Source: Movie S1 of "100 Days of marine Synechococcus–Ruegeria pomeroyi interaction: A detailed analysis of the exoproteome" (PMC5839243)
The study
The authors grow the marine cyanobacterium Synechococcus sp. WH7803 together with the heterotrophic bacterium Ruegeria pomeroyi DSS-3 for 100 days, in enriched artificial seawater or natural seawater, and follow the proteins found outside the cells. R. pomeroyi carries a flagellum.

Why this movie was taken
It is one of several films of R. pomeroyi alone under different nutrient conditions. Here the cells are in artificial seawater taken from a two-week-old Synechococcus culture and filter-sterilized, so it holds what the cyanobacteria released but not the cyanobacteria. Single-panel greyscale light microscopy, with no fluorescent marker; 100x objective, concave slide, widefield camera. Cells lie at different depths, so many may be out of focus. The paper does not identify the large dark object at the right edge. The methods describe 10 s videos for the motility counts; whether this file is exactly that long is not stated. No clock or scale bar is visible.

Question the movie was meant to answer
How do R. pomeroyi cells behave in this medium; do they change position, and if so, in what manner?

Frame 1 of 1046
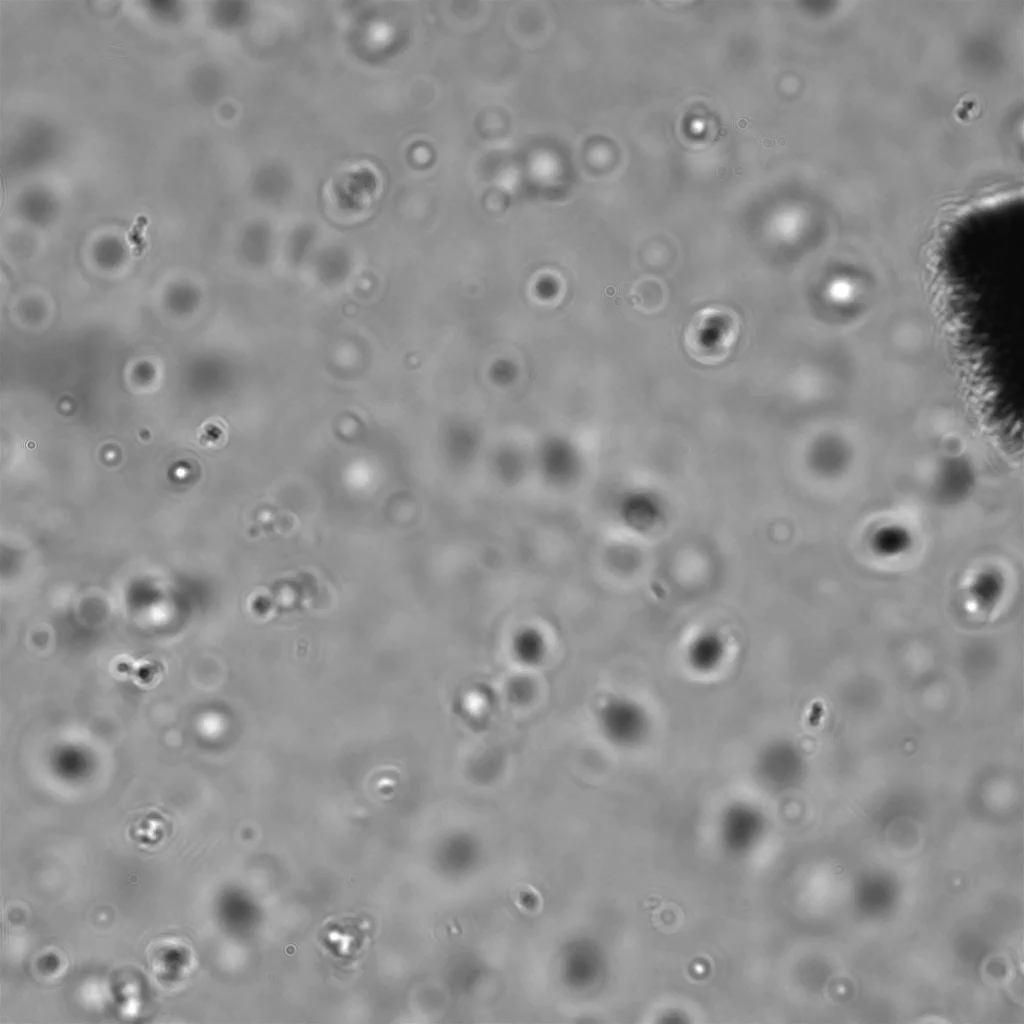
The system is a suspension of Ruegeria pomeroyi, a marine heterotroph that cannot fix carbon by photosynthesis and lives largely on dissolved organic matter. Here its food is whatever Synechococcus released over two weeks, since filtration has removed the cyanobacteria themselves. Each bacterium can build a flagellum, a helical filament turned at its base by an ion-driven rotary motor. Other flagellated bacteria average about 25 µm per second, some 10-20 body lengths [PMC10866024]. Swimming costs energy but lets a cell search for patchy nutrients. The experiment asks whether cells in this medium swim, or only jiggle and drift. Brownian motion would give small, directionless steps, flow would carry neighbours together, and swimming would give sustained, independent paths.

At the start, the population is spread through the depth of the liquid. A few small bodies are sharp, including a short, constricted one that could be a dividing cell or two attached cells, while most appear as blurred discs and rings above or below focus. Several compact groups suggest that some cells are clumped, although particles could look similar. The large dark mass sits in the same place, with nearly the same outline, in the study's two other films, so it most likely belongs to the microscope's optics and not to this sample. Flagella are too thin to see here, and one frame cannot show who is motile.

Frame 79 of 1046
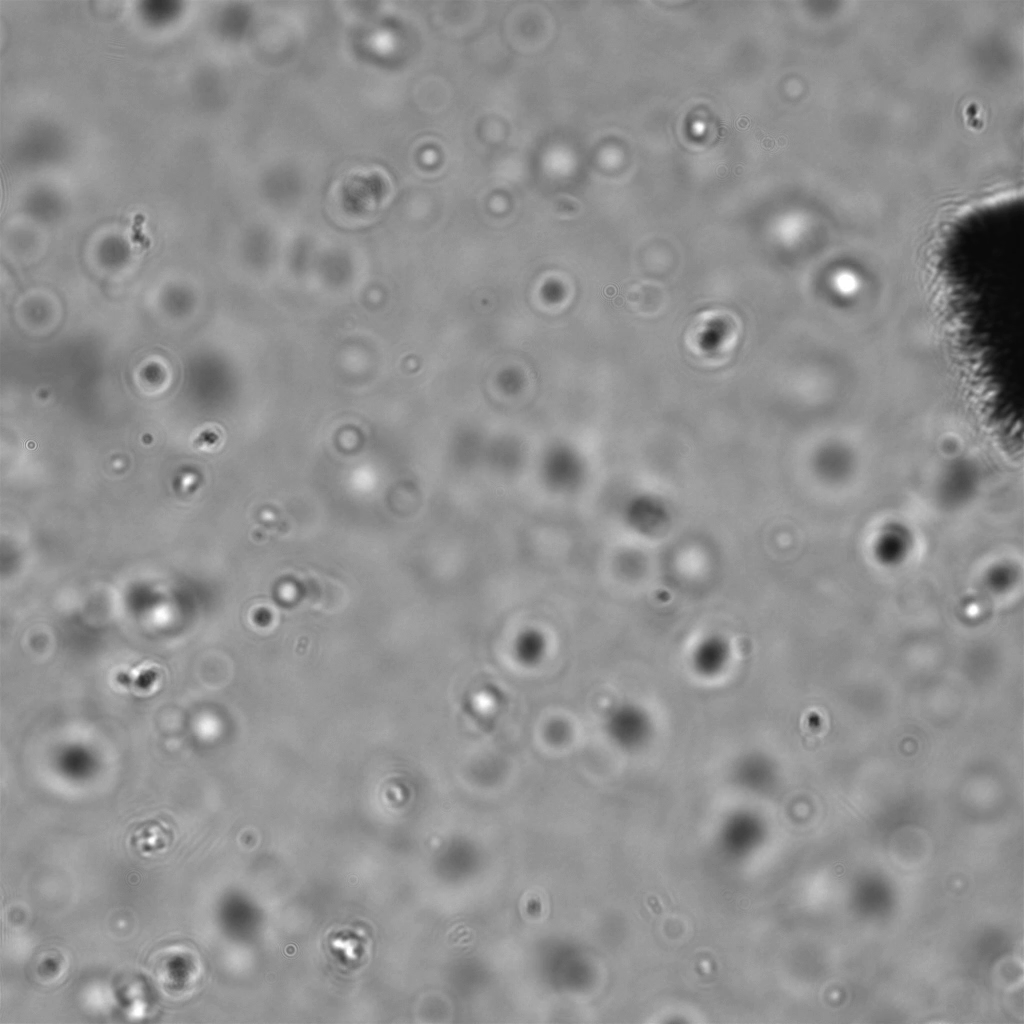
Most of the population is suspended passively: nearly all the bodies shift only a fraction of their own blurred width, many slightly in the same direction, as expected from weak flow plus Brownian jostling. The dark mass cannot tell flow from a moving stage, because it is probably fixed in the optics, but either would carry neighbours together.

A few bodies break that pattern. One blurred, rounded body beside a bright and a dark neighbour moves steadily away from both by about its own diameter, while they hardly shift. Another blurred body creeps on a different heading. A third, small and faint, is the most telling: it travels several of its widths past a bright neighbour at left of centre, then swings round within a short stretch and starts back. Uniform flow cannot explain these separate headings, and diffusion would not give smooth advances of this size. I think the small one is a swimmer making a reversal or tight turn, although it is faint and changes depth as it goes.

The short, constricted body now looks compact, probably because it has turned toward end-on. It is free to rotate in the liquid, and thermal torque could suffice, although a slowly working flagellum is not excluded.

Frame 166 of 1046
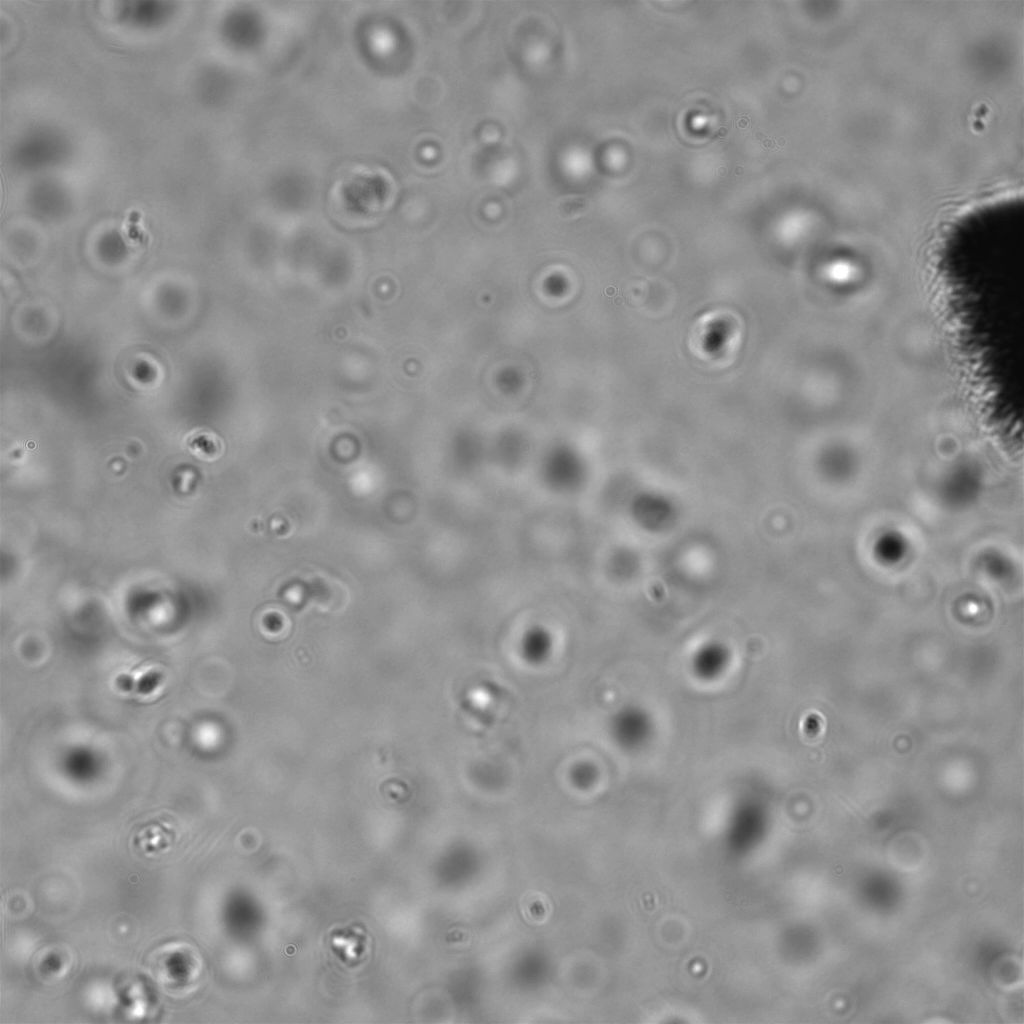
Most of the population still does not travel: neighbours keep their arrangement and shift by only a small part of their blurred width, so jostling and weak drift remain the best account for them.

The rounded body keeps leaving its neighbours on the same diagonal, by more than its own width, while they barely shift. Its consistent heading is less like a random walk than like slow propulsion or a local current at its depth; its smooth path shows neither a fast run nor a sharp turn. A large blurred body also enters from the top edge and heads inward on a different course, passing over a faint ring that stays put. The small faint cell completes its turn and carries on back past its bright neighbour, so its change of heading was lasting. Separate paths among stationary neighbours favour swimming by a few cells over a stream.

Several small bodies turn in place instead. The constricted one changes from compact to elongated and then tilts another way, supporting the earlier idea of free rotation, and a loose pair of small bodies changes its relative orientation. For cells this small, thermal rotation could do this without a working flagellum. Two dark bodies now overlap in projection, but at unknown depths this is not evidence that they attached.

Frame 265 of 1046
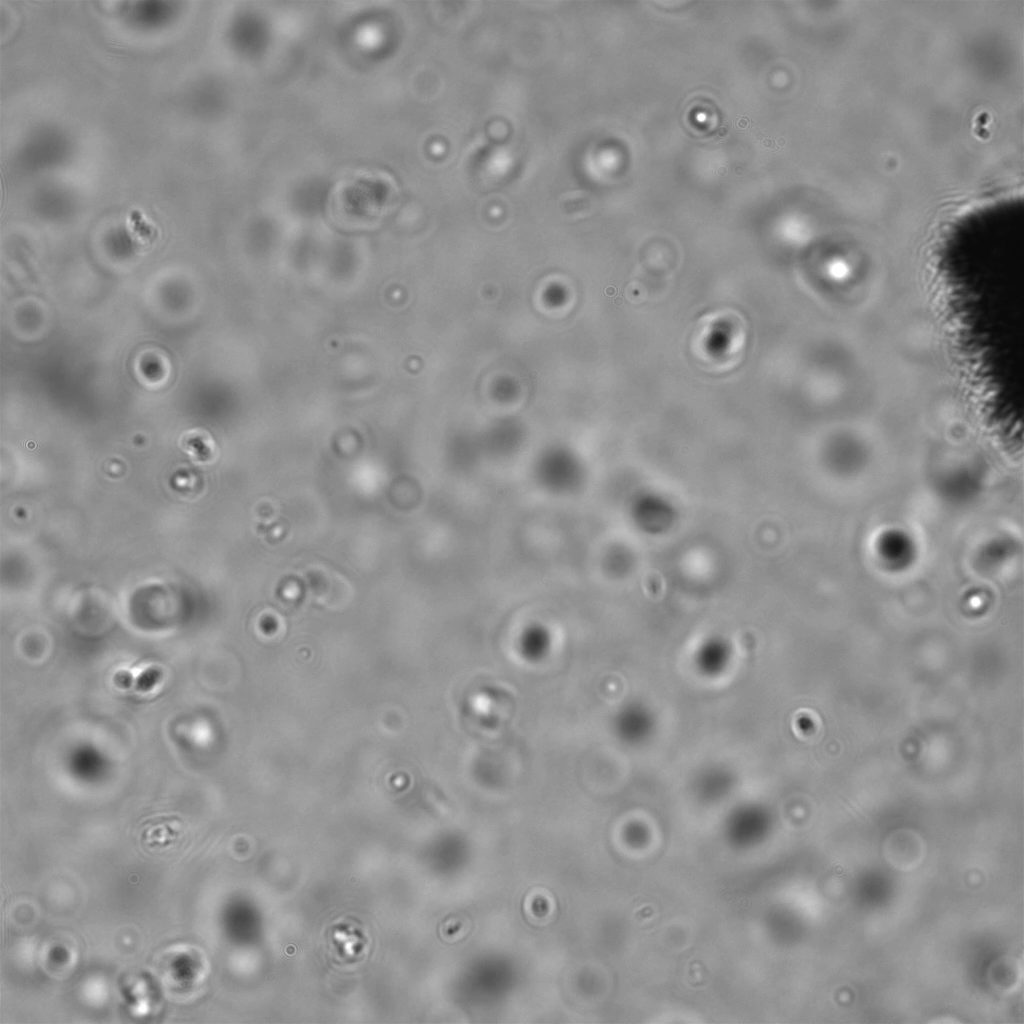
A minority of the suspended bodies now look motile, each on its own heading, while most neighbours only jostle. The rounded body keeps the same diagonal without pausing. Diffusion would make it wander, so persistence over successive intervals favours propulsion.

The blurred body near the top travels steadily by about twice its apparent width, on a different heading, until it overlaps a nearly stationary body. A smaller cell farther along the top moves off on another heading, past stationary rings, and a faint slender rod low in the field makes the fastest run so far. The rod covers roughly three of its own lengths in the last 40 frames, about four times the rounded body's pace, with its long axis along its path, as expected of a cell driven from one end. Such varied directions and speeds rule out one uniform stream, and make currents at different depths a poor explanation.

The merged dark blur to one side of the rounded swimmer's path resolves into two bodies, showing that overlap need not mean attachment. The constricted cell still turns in place, so activity probably differs among cells sharing the same medium.

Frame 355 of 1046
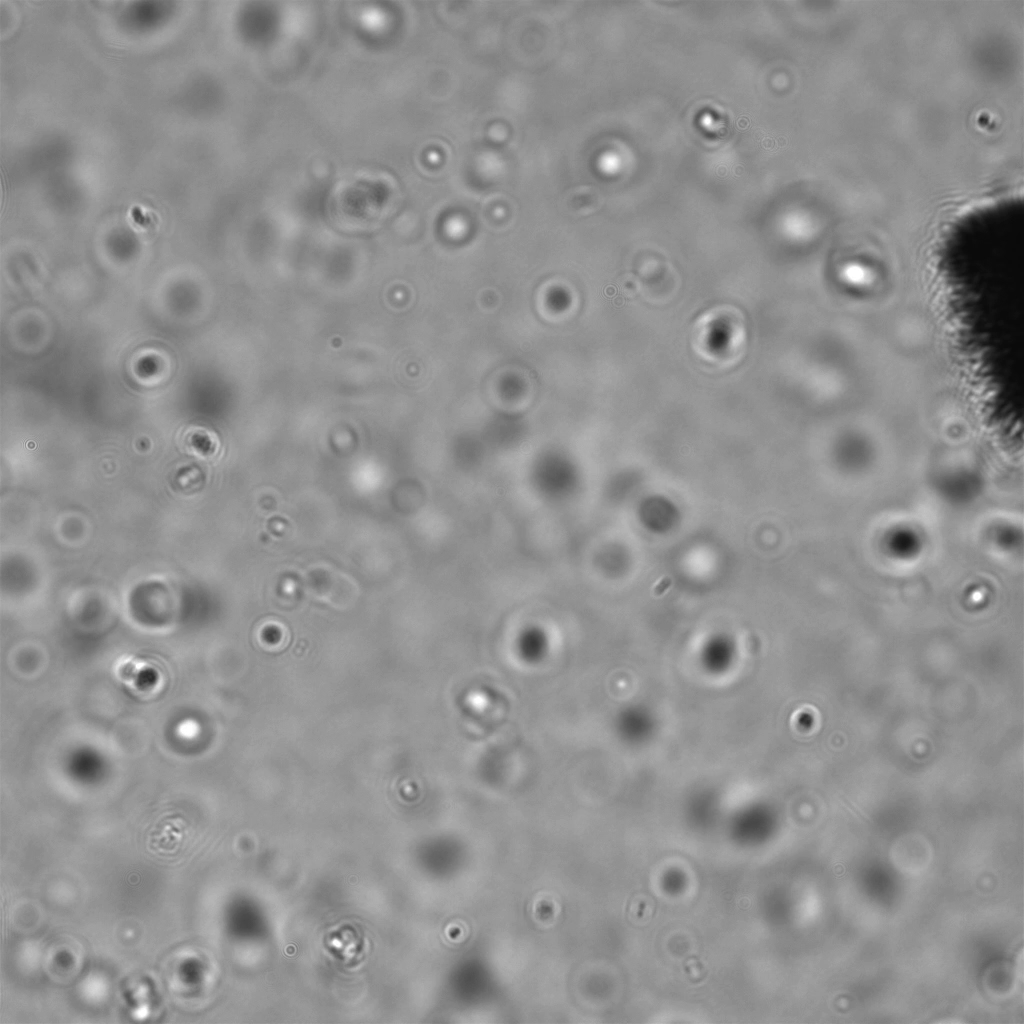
Several swimmers keep going while most of their neighbours stay almost in place, so sustained propulsion now explains them better than jostling. The slender rod low in the field makes the clearest run: it passes a small stationary cell without sticking and goes on by several of its own lengths before it fades, its long axis staying near its path as that path bends gently. The rounded body continues on its diagonal in steady steps, about four times more slowly, and covers more than its own width.

The traveller near the top moves out of its overlap with the stationary body and becomes smaller and sharper as it nears the focal plane. It passed above or below that body without sticking. Because these cells diverge among near-stationary neighbours, a single stream cannot be responsible. None shows a tumble or reversal here.

A short rod near the centre shows the contrasting passive behaviour. It sharpens into view, swings from upright toward horizontal, then partly back, yet hardly travels. That back-and-forth turning is what thermal torque would produce in a free micron-sized cell. Its flagellum may be absent or idle, but the movie cannot distinguish these.

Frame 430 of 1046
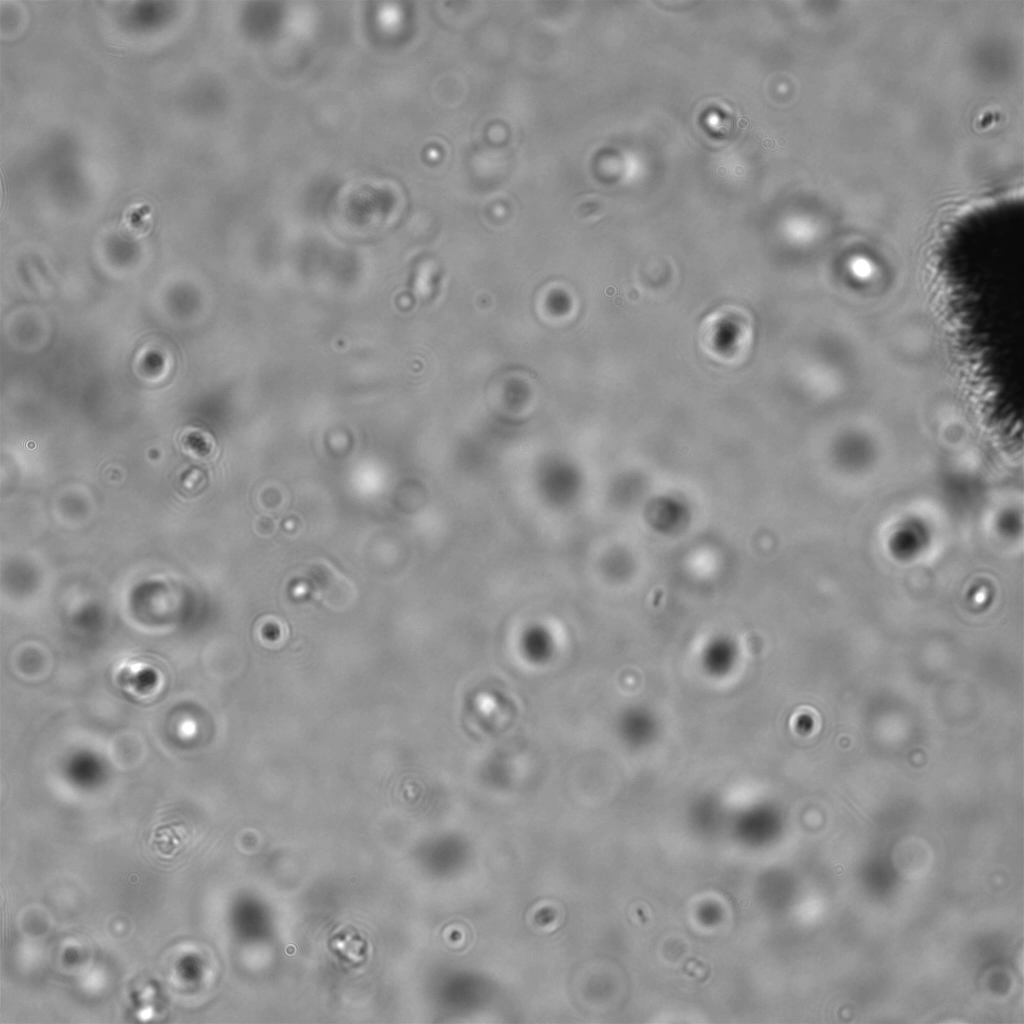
The traveller near the top now gives the strongest evidence for flagellar swimming, because it turns as it advances. Over one steady run it looks round, then stretched and tilted, then upright, and the same sequence starts again while its heading hardly changes. In swimming bacteria, the body must counter-rotate against the flagellum, and an off-axis rod wobbles as it does so. That probably explains the repeat, although sampling could hide a faster rhythm and a rod tumbling in local shear could look similar. The rounded swimmer also holds its diagonal course, again without a sharp turn or reversal.

Most cells remain in place. The short rod near the centre swings back toward upright with little net travel, and a dark body left of the edge becomes elongated as it changes orientation, showing rotation without a run. A bright blur splits into two neighbouring bodies that earlier overlapped in projection; gradual separation or turning fits better than division on this timescale.

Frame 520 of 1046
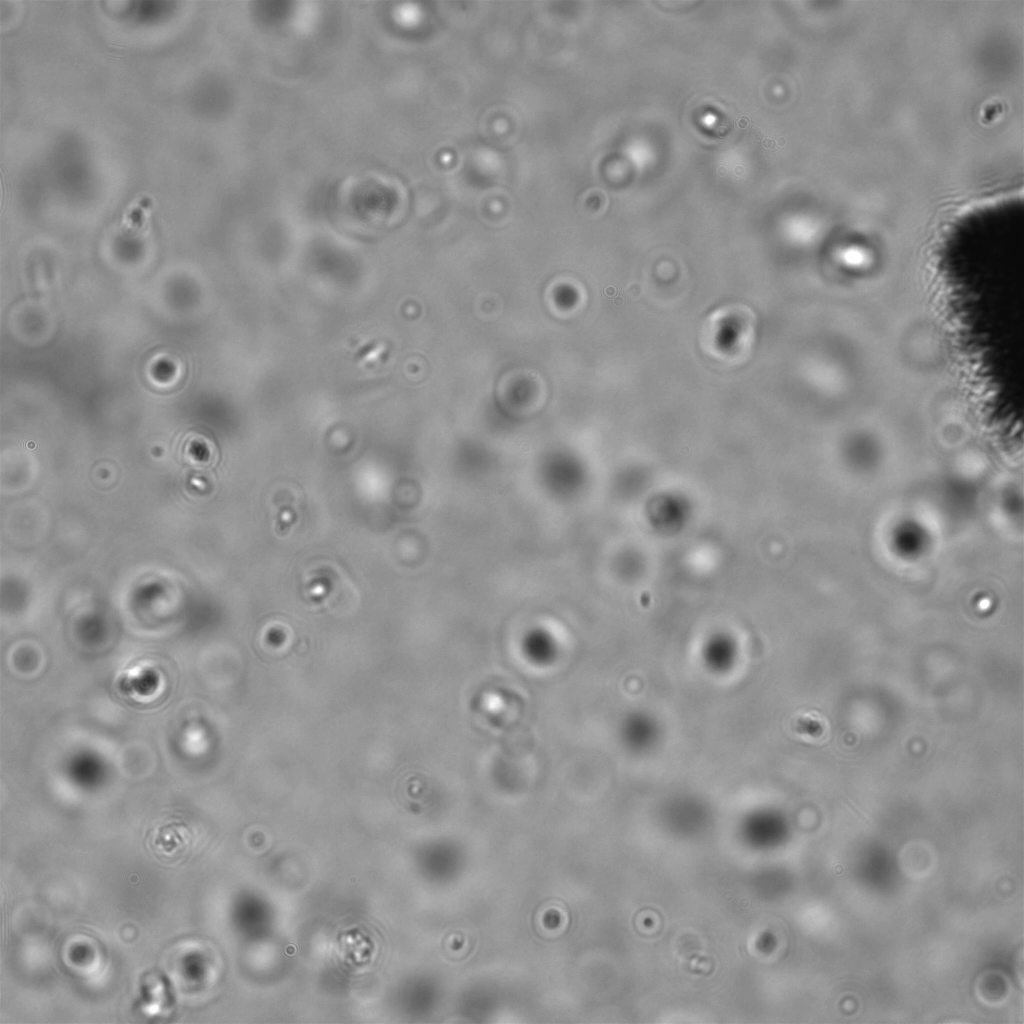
The traveller near the top sustains its run through a fourth interval, keeping flagellar propulsion the best explanation. It separates from the small round body beside it, which moves little and the other way, and covers more than its own length in fairly even steps. Its body swings from upright to tilted several times while its heading bends only slightly. That fits a wobbling swimmer, although I cannot confirm a regular rhythm.

A rounded body low in the field, probably the earlier diagonal swimmer, moves on a different heading by more than its width. Neither makes a visible reversal or tumble.

Most cells still hold their places while their axes turn. A small rod below the dark pair shortens to a dot without travelling far, probably turning end-on while changing depth; another rounded cell becomes elongated and textured. The dark pair drifts apart, and a deeper blur resolves into two bodies, again favouring projection overlap over stable attachment. Motility therefore remains limited to a minority.

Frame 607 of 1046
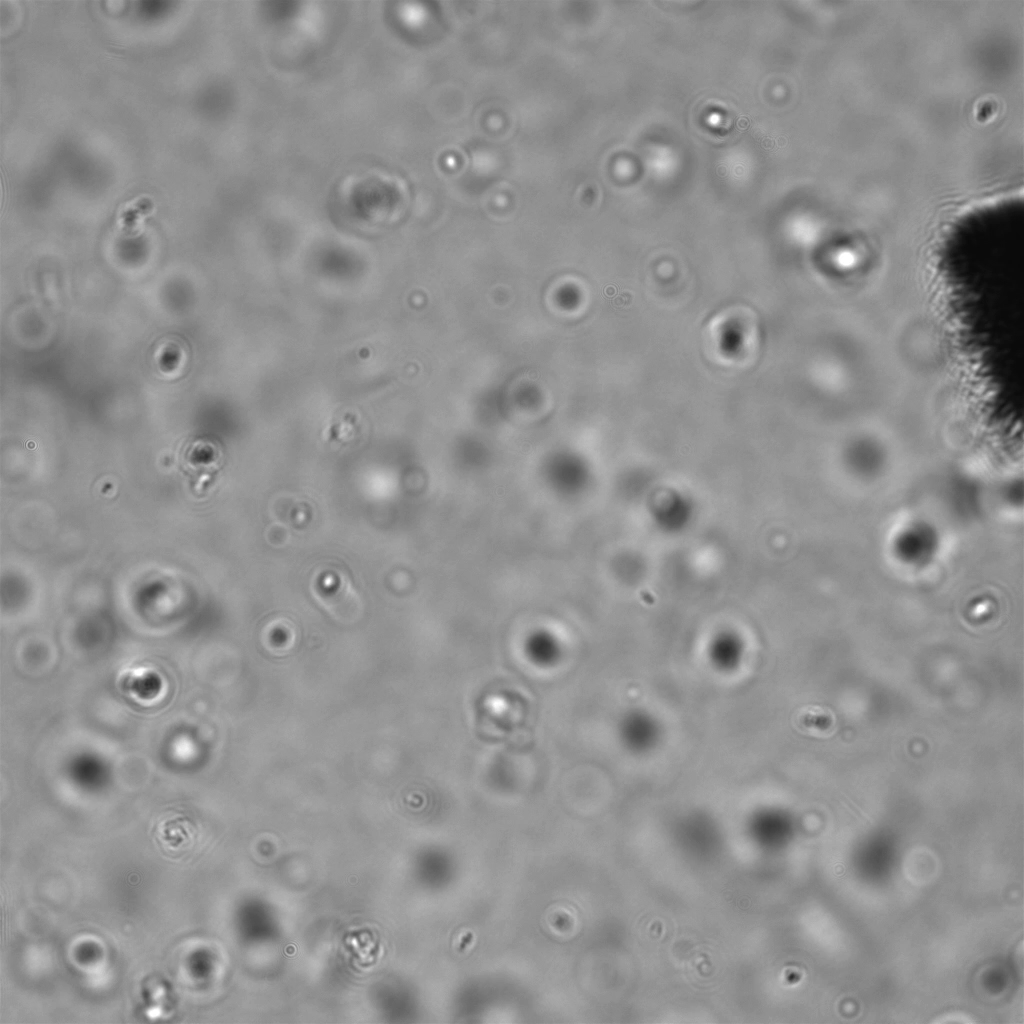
Most of the population still lacks sustained propulsion: neighbouring bodies shift together by a small part of their blurred width, consistent with weak drift, while individual cells turn and change depth.

The traveller near the top swims on through the focal plane. Now sharp, it covers two to three of its own lengths on nearly the same heading. In focus it shows two lobes, so it may be a dividing cell or an attached pair, and its axis keeps flipping between tilted and upright. Small sharp bodies beside its path hardly move, so a current at its depth would have to be implausibly narrow.

The rounded body low in the field also advances diagonally by more than its in-focus width and sharpens as it approaches the focal plane. A slender body near the top runs quickly in another direction, its long axis close to its path, until it is lost against a bright cell. Left of centre, a small blurred round body that had lingered begins to move off past stationary neighbours.

The short rod near the centre leans progressively away from upright with little travel, and a two-lobed body to its right turns toward horizontal. Thermal torque is enough to explain both turns, so rotation alone does not show a working flagellum.

